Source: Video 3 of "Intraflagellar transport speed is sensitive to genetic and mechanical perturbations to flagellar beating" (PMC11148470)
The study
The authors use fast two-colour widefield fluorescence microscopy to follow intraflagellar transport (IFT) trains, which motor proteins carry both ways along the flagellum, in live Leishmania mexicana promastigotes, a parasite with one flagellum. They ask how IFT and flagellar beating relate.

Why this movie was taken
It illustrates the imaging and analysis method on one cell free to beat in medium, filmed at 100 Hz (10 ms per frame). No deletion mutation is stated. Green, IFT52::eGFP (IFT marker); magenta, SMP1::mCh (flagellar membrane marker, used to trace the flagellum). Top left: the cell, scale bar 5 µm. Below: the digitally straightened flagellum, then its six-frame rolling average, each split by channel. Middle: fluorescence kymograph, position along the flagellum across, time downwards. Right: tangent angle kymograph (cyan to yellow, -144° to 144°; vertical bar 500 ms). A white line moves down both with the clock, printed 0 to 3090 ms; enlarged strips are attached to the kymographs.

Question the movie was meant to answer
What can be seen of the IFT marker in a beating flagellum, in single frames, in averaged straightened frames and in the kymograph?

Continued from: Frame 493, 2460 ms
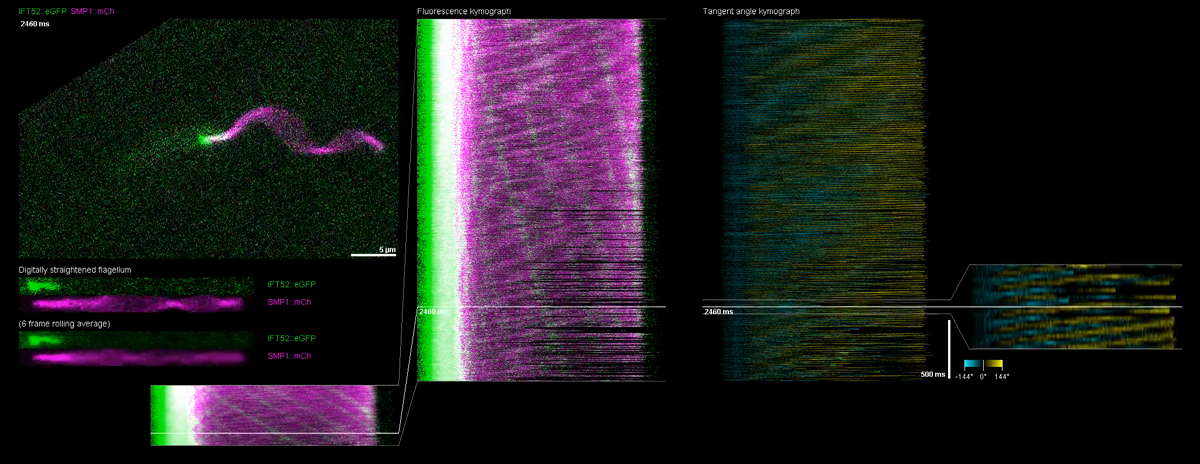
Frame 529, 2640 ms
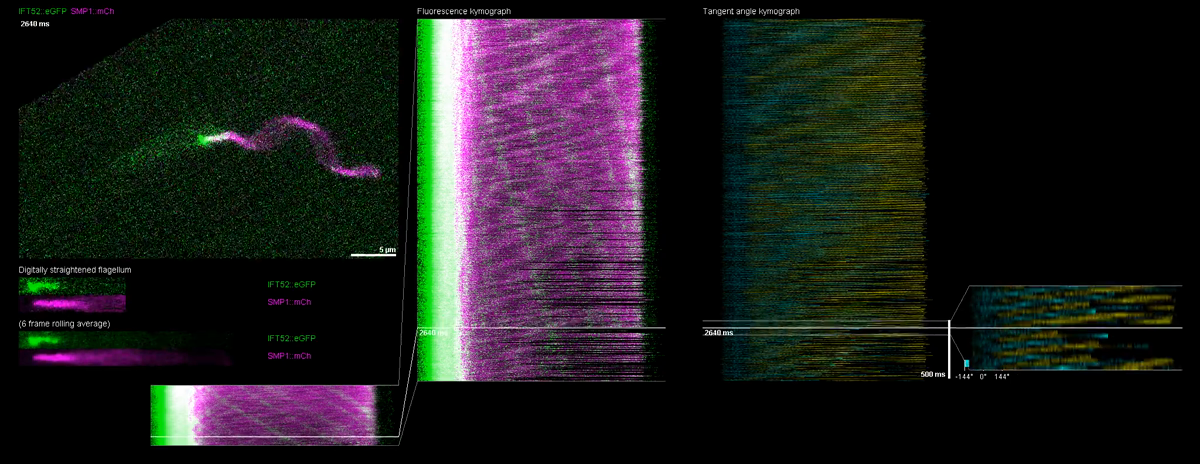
The flagellum keeps beating without a pause, and its rhythm now departs from 50 Hz for longer than before. It still roughly inverts every 30 ms, but between matching phases (2460, 2520, 2580 and 2640 ms) the bends creep toward the cell body by about 0.7 wavelength in total, mostly after 2520 ms. That averages about 4 Hz away from 50 Hz: near 54 Hz for tip-to-base waves, 46 Hz for base-to-tip. An offset of this size spanning several beats suggests that dynein-driven frequency really wanders by up to about 10%, more than the few percent I proposed. Bend shape and amplitude look similar, so timing varies without an obvious change of beat type.

IFT52 remains pooled at the anchored base. From 2490 to 2610 ms the averages mostly reach the tip and show no bright accumulation there. At 2640 ms tracing again stops on a blurred limb, although SMP1 outlines the whole flagellum, so the distal part becomes uninformative.

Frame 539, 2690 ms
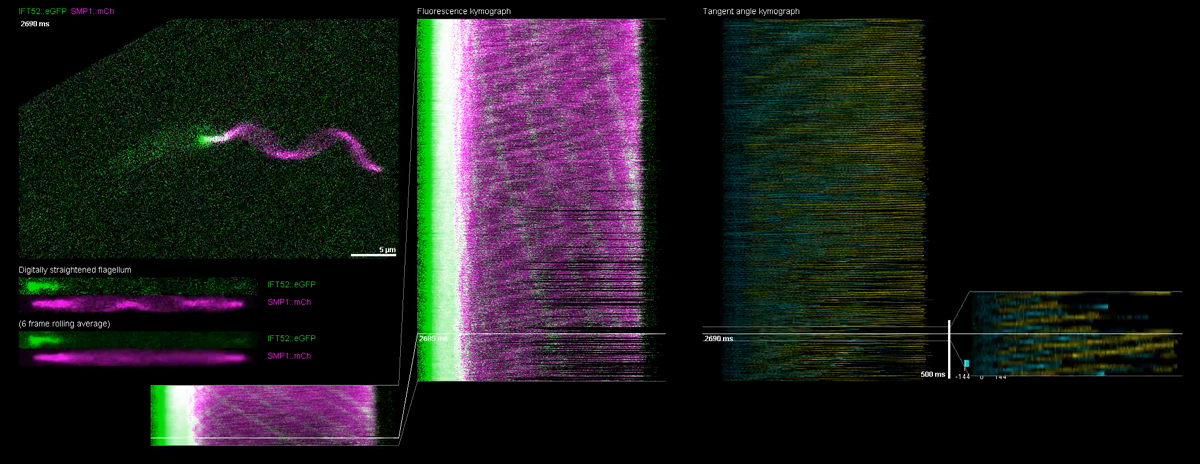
The flagellum has moved back toward step with the sampling, so the dynein-driven excursion of about 4 Hz from 50 Hz has eased. Its shapes at 2640, 2660 and 2680 ms nearly coincide, while 2650 ms is inverted after a single 10 ms step, showing a half-cycle directly. From 2650 to 2690 ms the bends creep toward the cell body by only about 0.1 wavelength, roughly 1–2 Hz from 50 Hz, though this is only two beats. Wave direction still cannot be read from this.

IFT52 may be reappearing just inside the tip: a faint patch lies there in the averages at 2680 and 2690 ms, while the basal pool is unchanged. It could be one or more trains gathering for turnaround. However, every trace from 2640 to 2680 ms stops short, SMP1 is also brighter at that spot, the two averages share most of their frames, and the patch is far weaker than the one around 1200 ms. Few complete traces, or a sharper tip, could therefore explain it; persistence through later beats would strengthen the case.

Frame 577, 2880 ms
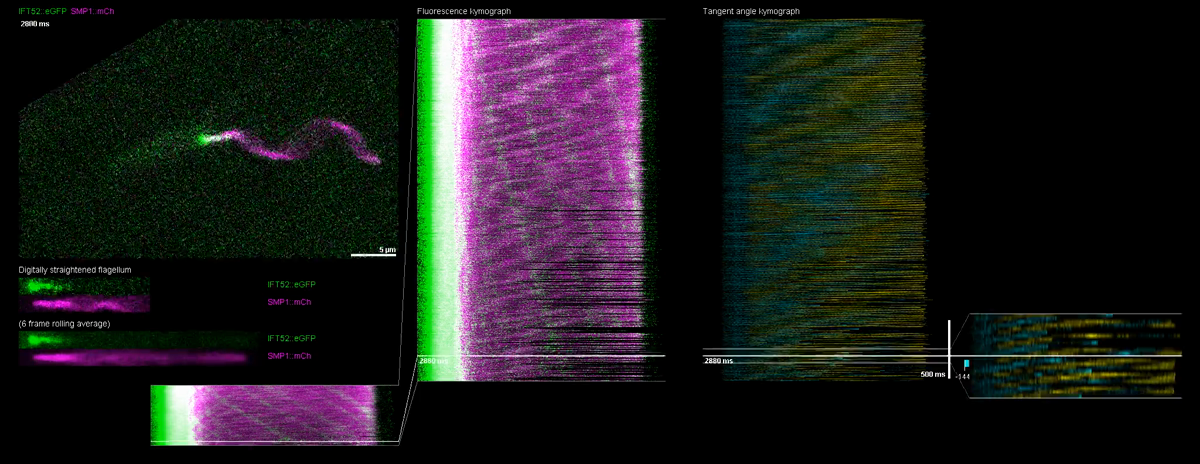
The flagellum keeps beating without a pause, but its near-lockstep around 2680 ms was brief. From 2720 to 2820 ms, bends of matching phase creep toward the cell body by about a third of a wavelength, roughly 3–4 Hz away from 50 Hz. The creep then slows, and the 2820, 2850 and 2880 ms shapes invert at each step with only about 0.1 wavelength of drift. Dynein-driven frequency is therefore probably wandering again by several percent over a few beats, while bend shape stays similar. Direction remains open.

The possible IFT52 patch at the tip lasts briefly and weakly: a trace remains around 2700–2720 ms, but it is gone by 2780 and 2850 ms, when single traces reach the tip. A small amount of IFT material may have passed through, but a briefly sharper tip would look much the same. SMP1 still outlines a whole flagellum when tracing stops short at 2760, 2820 and 2880 ms, and distal averages are dimmer. The basal IFT52 pool persists; with so few complete traces, trains in the distal half can no longer be followed.

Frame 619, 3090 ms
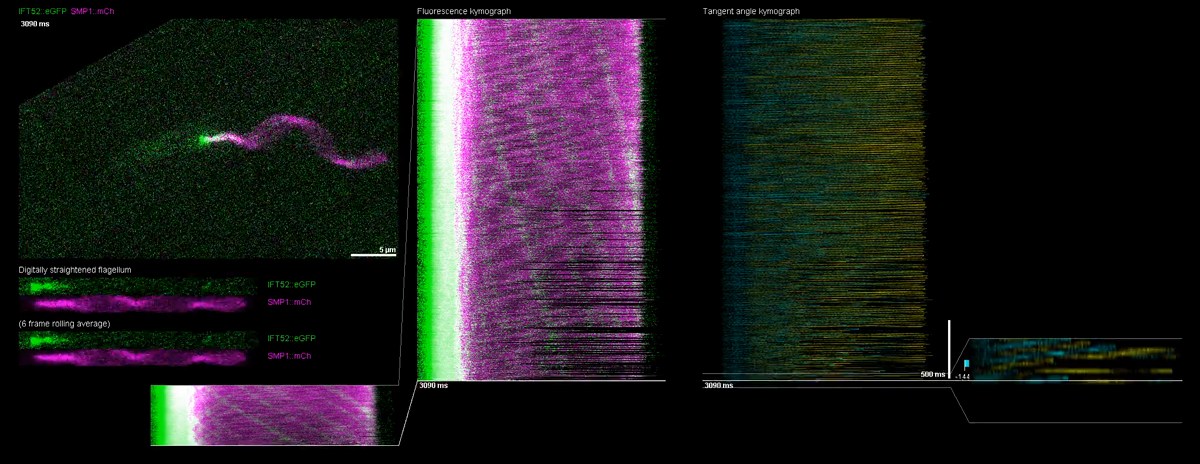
The flagellum beats to the end of the recording, and its rhythm again holds several percent away from 50 Hz. Shapes 110 ms apart nearly match (2950 and 3060 ms, 2980 and 3090 ms), where exact 50 Hz beating would invert them. With slight mismatch, this fits about 54 Hz if waves run tip to base, or 46 Hz if base to tip. Direction is still unresolved, but the wandering dynein-driven rhythm is supported.

IFT52 remains pooled at the anchored base. A faint patch in the distal half at 3090 ms appears in both straightened views, but they look identical there, probably because the averaging has run out of later frames, so this is not independent support. It also lies where SMP1 is sharpest.

Overall, single frames show IFT52 at the base and, at times, near the tip; averaging also shows a train crossing the distal shaft to feed the tip patch; and the kymograph shows several outward trains at about 3.7 µm/s. Anterograde trains therefore keep moving while the flagellum beats. A much weaker component of opposite slope hints at retrograde trains without resolving them.

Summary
Axonemal dyneins bend the Leishmania flagellum, while IFT motors carry IFT52-containing trains between axoneme and membrane. From 0 to 3090 ms the flagellum beat without a pause, with similar alternating bends that left the anchored proximal micrometre or two nearly straight. The rate was close to 50 Hz by the printed clock but wandered: bends usually crept toward the cell body, stepped briefly toward the tip near 1600 ms, matched the sampling until about 1740 ms, and differed from 50 Hz by about 4 Hz around 2520–2640 ms and near the end. Because this nearly matches half the frame rate, wave direction could not be read; the near-symmetric waveform favours the known tip-to-base beat.

IFT52 stayed pooled at the flagellar base throughout, and a faint spot lay near the tip from the start. One anterograde train crossed the distal shaft from about 300 ms at roughly 4 µm/s and reached the tip region near 1100 ms, where IFT52 brightened and slowed until about 1450 ms. A second, fainter train probably joined it around 1600–1760 ms; the patch then faded. Another train moved from near the base past mid-flagellum during the recording. SMP1 dimmed by about 40%, probably through bleaching, and after about 2000 ms more traces stopped on blurred limbs, so distal IFT52 was poorly sampled although the flagellum was intact.

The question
The movie answers most of this. In single frames, IFT52 is clear at the base and, when material gathers, near the tip (for example 0, 1200 and 1300 ms). Six-frame averaging spans about three beats but only about 0.2 µm of train travel, so it removes bend-related blur and reveals faint moving patches, best the distal train between about 480 and 1100 ms. The kymograph shows most: several IFT52 streaks running base to tip at about 3.7 µm/s, absent from SMP1 and sloping opposite to the beat bands. A weak component at similar speed in the opposite direction hints at retrograde trains, but none could be followed. Anterograde transport therefore continues during beating. One cell cannot show whether either process affects the other.

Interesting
1. Both rates are fast by the printed clock. The companion movie of a freely beating IFT172-tagged cell, sampled at 200 Hz, gives about 17 Hz and anterograde trains at about 1.6 µm/s; here they are about 50 Hz and 3.7 µm/s, against a reported 20–25 Hz for this beat (PMC7595685) and 2.5 µm/s for Trypanosoma brucei trains (PMC4003483). This cell may be warmer or unusually active, or the time scale may be off by about two, which would bring both near the usual values. The mismatch is clear, its cause a guess. Checking the camera timestamps, or imaging this line at 400 Hz, would decide and would settle wave direction.

2. An arriving train slowed from about 4 to roughly 1 µm/s near the tip and left a patch lasting several hundred milliseconds. It could be disassembling before return, as structures from Chlamydomonas indicate (PMC11349379). Bleaching is unlikely because the basal pool kept its brightness. I am fairly confident of the arrival, less of the fate. Photoactivating IFT52 at the tip while imaging an IFT dynein subunit could reveal turnaround.

3. The beat rate wanders by several percent without an obvious change of waveform, though bends may be slightly smaller when the rate is furthest from 50 Hz. Dynein switching or load may fluctuate. I am fairly confident of the wandering, less of its size, since it is inferred from aliasing. Faster imaging of free and tethered cells would test it.

